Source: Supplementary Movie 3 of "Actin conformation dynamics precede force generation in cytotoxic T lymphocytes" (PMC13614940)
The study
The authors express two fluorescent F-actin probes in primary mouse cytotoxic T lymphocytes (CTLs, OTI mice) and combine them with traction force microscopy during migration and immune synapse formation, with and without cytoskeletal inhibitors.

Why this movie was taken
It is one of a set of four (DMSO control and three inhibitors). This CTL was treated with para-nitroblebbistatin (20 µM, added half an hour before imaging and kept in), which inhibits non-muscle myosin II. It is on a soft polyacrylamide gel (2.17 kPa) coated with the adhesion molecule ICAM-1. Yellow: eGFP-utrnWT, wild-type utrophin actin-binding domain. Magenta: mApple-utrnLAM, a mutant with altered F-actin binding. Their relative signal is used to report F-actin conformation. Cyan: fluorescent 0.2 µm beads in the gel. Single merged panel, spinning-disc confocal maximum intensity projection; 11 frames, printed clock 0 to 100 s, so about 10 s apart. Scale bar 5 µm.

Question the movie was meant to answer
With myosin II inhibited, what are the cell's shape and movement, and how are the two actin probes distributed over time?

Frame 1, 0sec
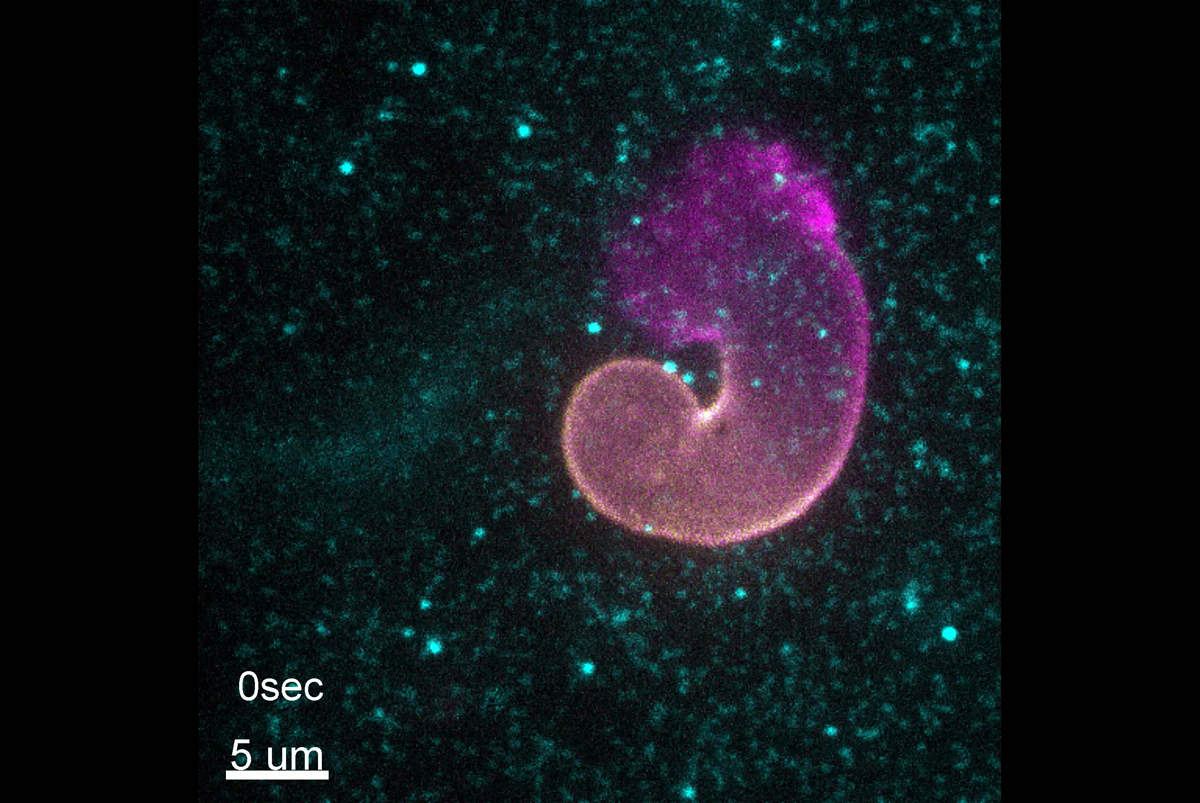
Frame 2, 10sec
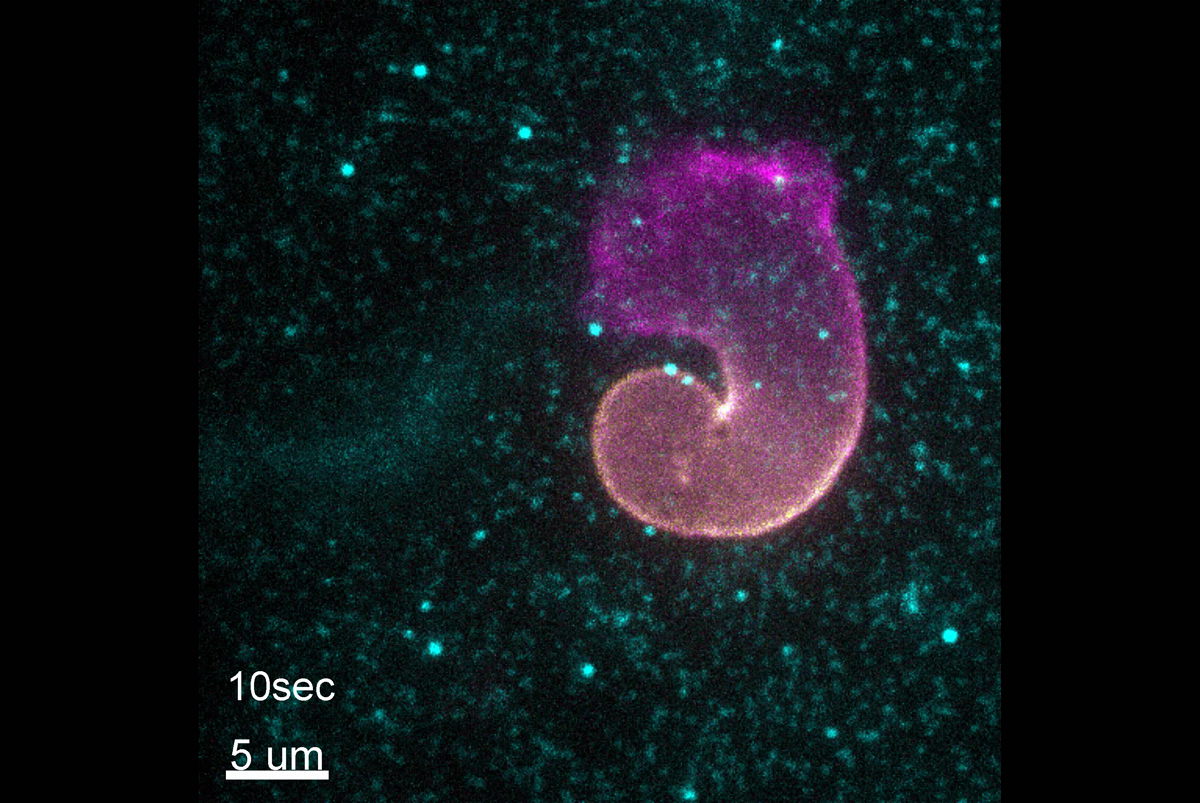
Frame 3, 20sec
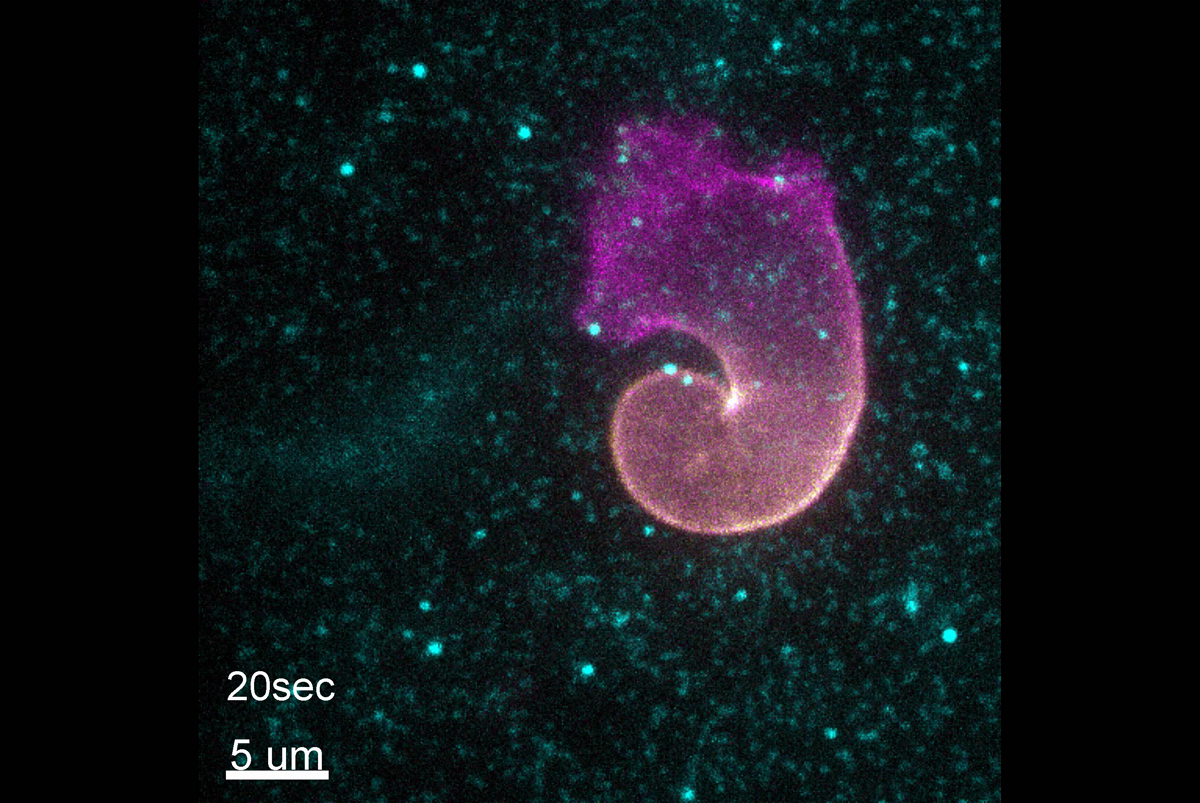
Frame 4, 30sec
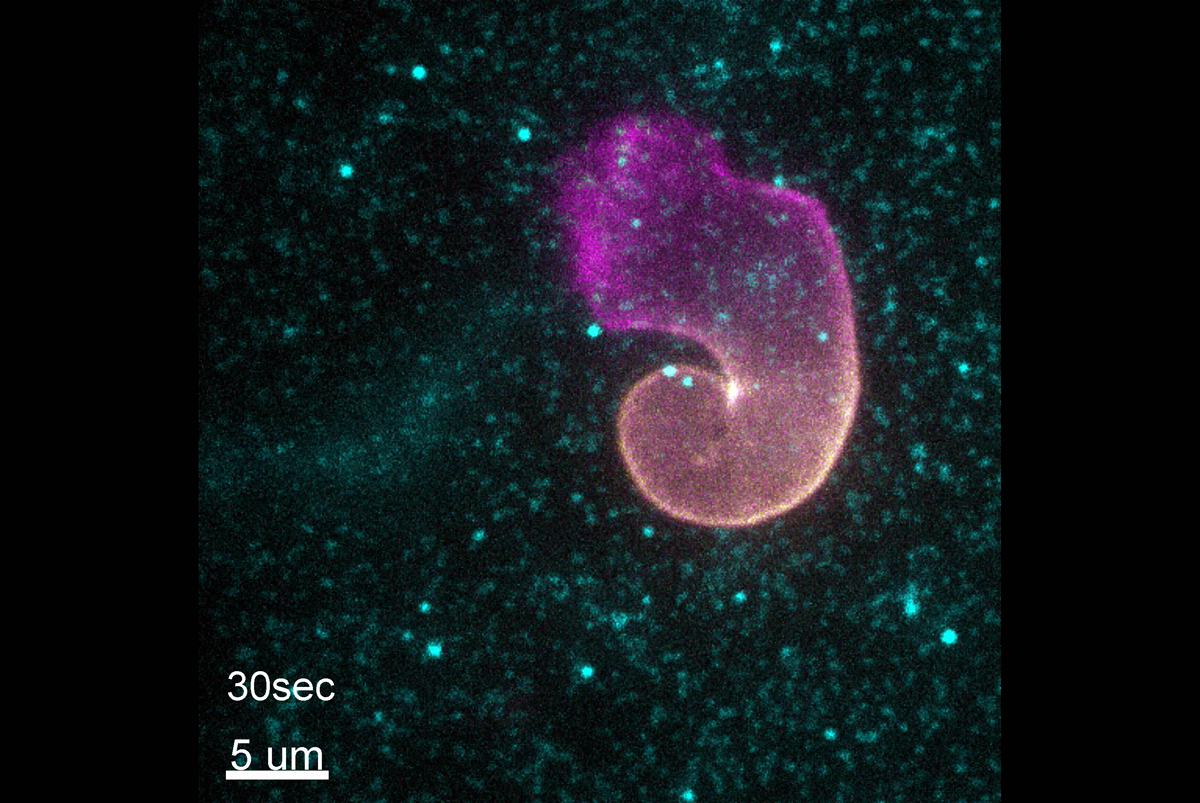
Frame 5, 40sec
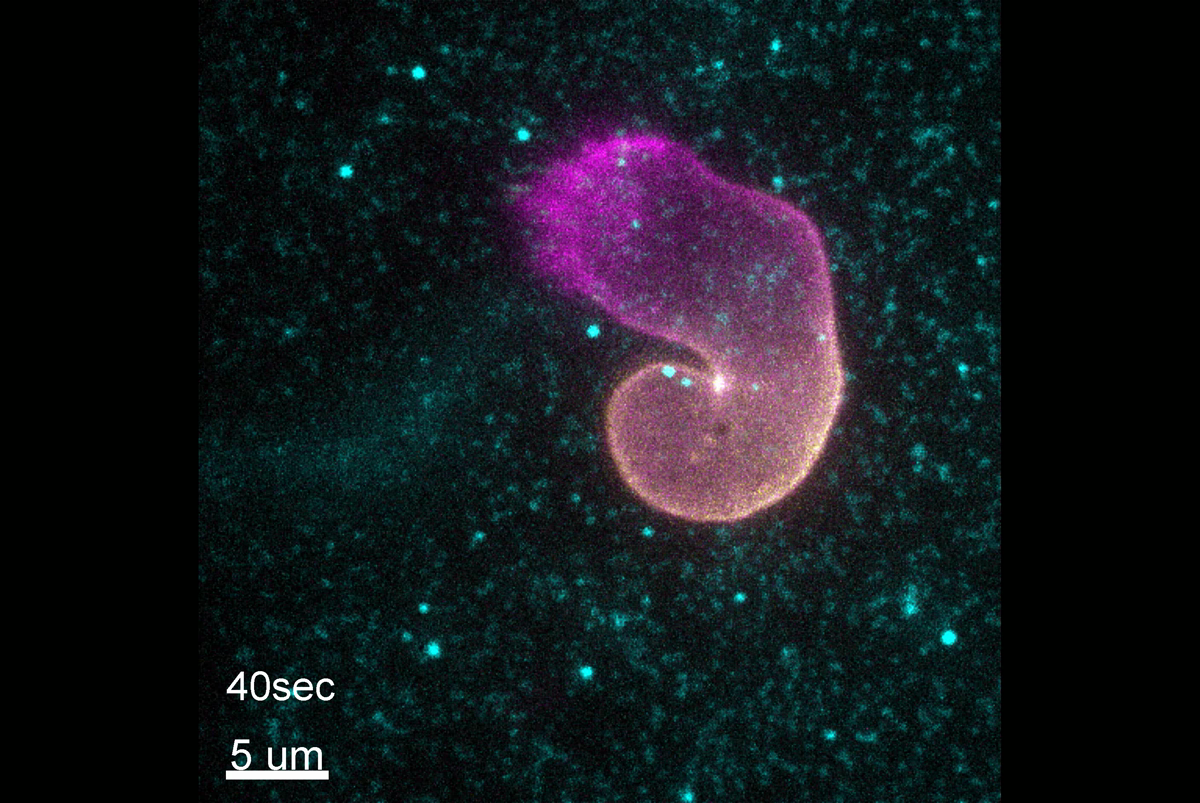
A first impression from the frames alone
The brightest mApple-utrnLAM repeatedly marks stalled or withdrawing edge, not the fastest-advancing edge. Seen: the densest LAM bands of the movie lie on the two flanking margins at 70 s, while those margins fall back about 1 µm each. The tip advancing about 2.5 µm at that moment carries dimmer, diffuse LAM. The LAM line along the receding notch at 20 s and the bands at the bases of the side protrusions at 50-60 s follow the same pattern. At 40 s the advancing front is itself bright, so the rule is not absolute. The bands gain little visible wild-type probe while dense, then thin within about 10-20 s and give way to smooth edge that carries some wild-type probe. Inference: LAM intensity may report compacted or folded branched network, so a high LAM signal alone should not be read as active protrusion. Conversion to rear-like actin may come after compaction, when the network is dismantled.

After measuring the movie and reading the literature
Front-actin probe often brightest where edge stalls
In one crawling killer T cell with its myosin motor blocked, the probe for front-type actin was brightest next to an edge that was stalled or about to pull back in 7 of 10 frames and next to an advancing edge in the other 3, so in this cell brightness alone did not show where the front was pushing.

A crawling T cell pushes out an actin-rich sheet labelled by utrnLAM, while wild-type utrophin (WT) labels the rear. The question is whether bright LAM marks pushing edge.

The tests that would settle cause cannot be run here: raw channels, height, a membrane marker, an Arp2/3 reporter and further pNB cells are missing. What follows is one cell.

In 7 of 10 frames the brightest front LAM lies by edge that is stalled or withdraws in the next 10 s; in 3 of 10 it lies by advancing edge. Around the low-WT margin, LAM is negatively related to edge displacement (rho -0.64 past, -0.43 next). I then tested whether this is merely a moving front with still flanks. With axial position controlled it stays (-0.72 and -0.48). The weakest form, the 20% least-WT edge, is negative forwards in 6 of 10 frames. The observation is partly confirmed because one named 70 s band is stalled and not receding, the 50-60 s sites are mixed, and only 5 of 13 arcs about to withdraw are clearly brighter than the median front.

The relation is clear in one of four other movies (untreated, glass), essentially absent in the DMSO gel cell, weak and mixed with CK666 and reversed with SMIFH2. It is not a general property of the probe, and no drug effect can be claimed.

Why is the edge bright? In the 70 s upper band, area fell 24%, total LAM 13%, and peak LAM rose 46%, as packing or folding predicts. Counting every withdrawing arc weakens this: LAM rises during withdrawal in 9 of 13, but area falls with LAM better retained in only 5 of 13 in that step and 2 of 13 before it. Assembly against a stalled membrane and projection of an upright ruffle remain open. Packing is my leading account at about 40%.

The idea that WT arrives after dismantling holds only loosely: WT/LAM goes 0.15, 0.14, 0.23, 0.31 around withdrawal, overlapping the withdrawal step.

In the text, supplements and two supplementary figures I read, the paper does not relate LAM to edge speed; its main figures could not be opened. Edge actin density not tracking speed has precedent in fibroblasts (PMC13015326). The result is mainly a caution for reading the probe.

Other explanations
1. Branched assembly continuing against a stalled membrane (force feedback), about 25%. For: lower flank gains summed LAM while stalled; argued in fibroblasts (PMC13015326). Against: the upper band needs no net gain. Needs an Arp2/3 or free-end reporter; not available.

2. Projection and height (upright ruffle, dim blurred advancing tip), about 25% as main cause. For: maximum projection of 0.8-1 µm slices; the advancing tip is blurred. Against, weakly: WT does not rise with LAM in the upper band, which excludes a thicker cell body but not a folded WT-poor sheet. Needs z-stacks and a membrane or volume marker; not available.

3. Conformation change raising LAM binding, under 5% as separable here: WT/LAM falls 0.18 to 0.10 in the upper margin, but packing of a WT-poor network predicts the same.

4. Contour or display artefact, about 5%: outward bias of bright edge would make the past correlation positive; it is negative across contours. Clipping lowers the peak.

5. Polarised-cell geometry as sole cause, now under 5%: tested and the correlation stays. It predicts the same in DMSO, where it is essentially absent.

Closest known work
Nearest opened: PMC13015326 (passages only; preprint). In fibroblasts, stress at the membrane raises Arp2/3-branched actin density at the edge and blebbistatin enriches branched actin in protrusions; it cites Mueller 2017 for membrane tension and edge density. Same: actin density is not a simple readout of edge speed, also with myosin inhibited. Left as new: a perimeter-wide negative relation of utrnLAM to edge speed in one pNB T cell, and one band that gains density while area falls.

PMC7688639 (passages): origin of the probes; utrnLAM is stronger at the front of neutrophil-like cells. No edge-velocity relation in the passages seen.

PMC5614560 (passages): HL-60 pseudopods largely exclude wild-type utrophin and keep similar thickness in extension and retraction; bears on the height rival. No LAM probe.

PMC5923236 (passages): PtK1 edge velocity against actin, Arp3, VASP; some protrusion classes show actin rising with velocity, another a plateau. Similar method, different cell and probe.

PMC5730206 (not opened, abstract): IQGAP1 prefers retracting areas in melanoma cells.

Eight searches found no report of utrnLAM peaking at stalled or withdrawing T-cell edge; coverage is openly licensed papers only.

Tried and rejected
Rejected: a low contour that traced the blur halo (rho only -0.01 to -0.34). Rejected: a rule for all conditions. Rejected: packing as a general account of withdrawing arcs (2 of 13 and 5 of 13). Rejected: WT strictly after withdrawal. Rejected: thick cell body raising both probes in the upper band. Checked: drift, repeats, clipping. Not possible: raw channels, height, membrane or volume marker, Arp2/3 reporter, more pNB cells, main figures. Not done: one common WT/LAM cut for the arc comparison between movies.

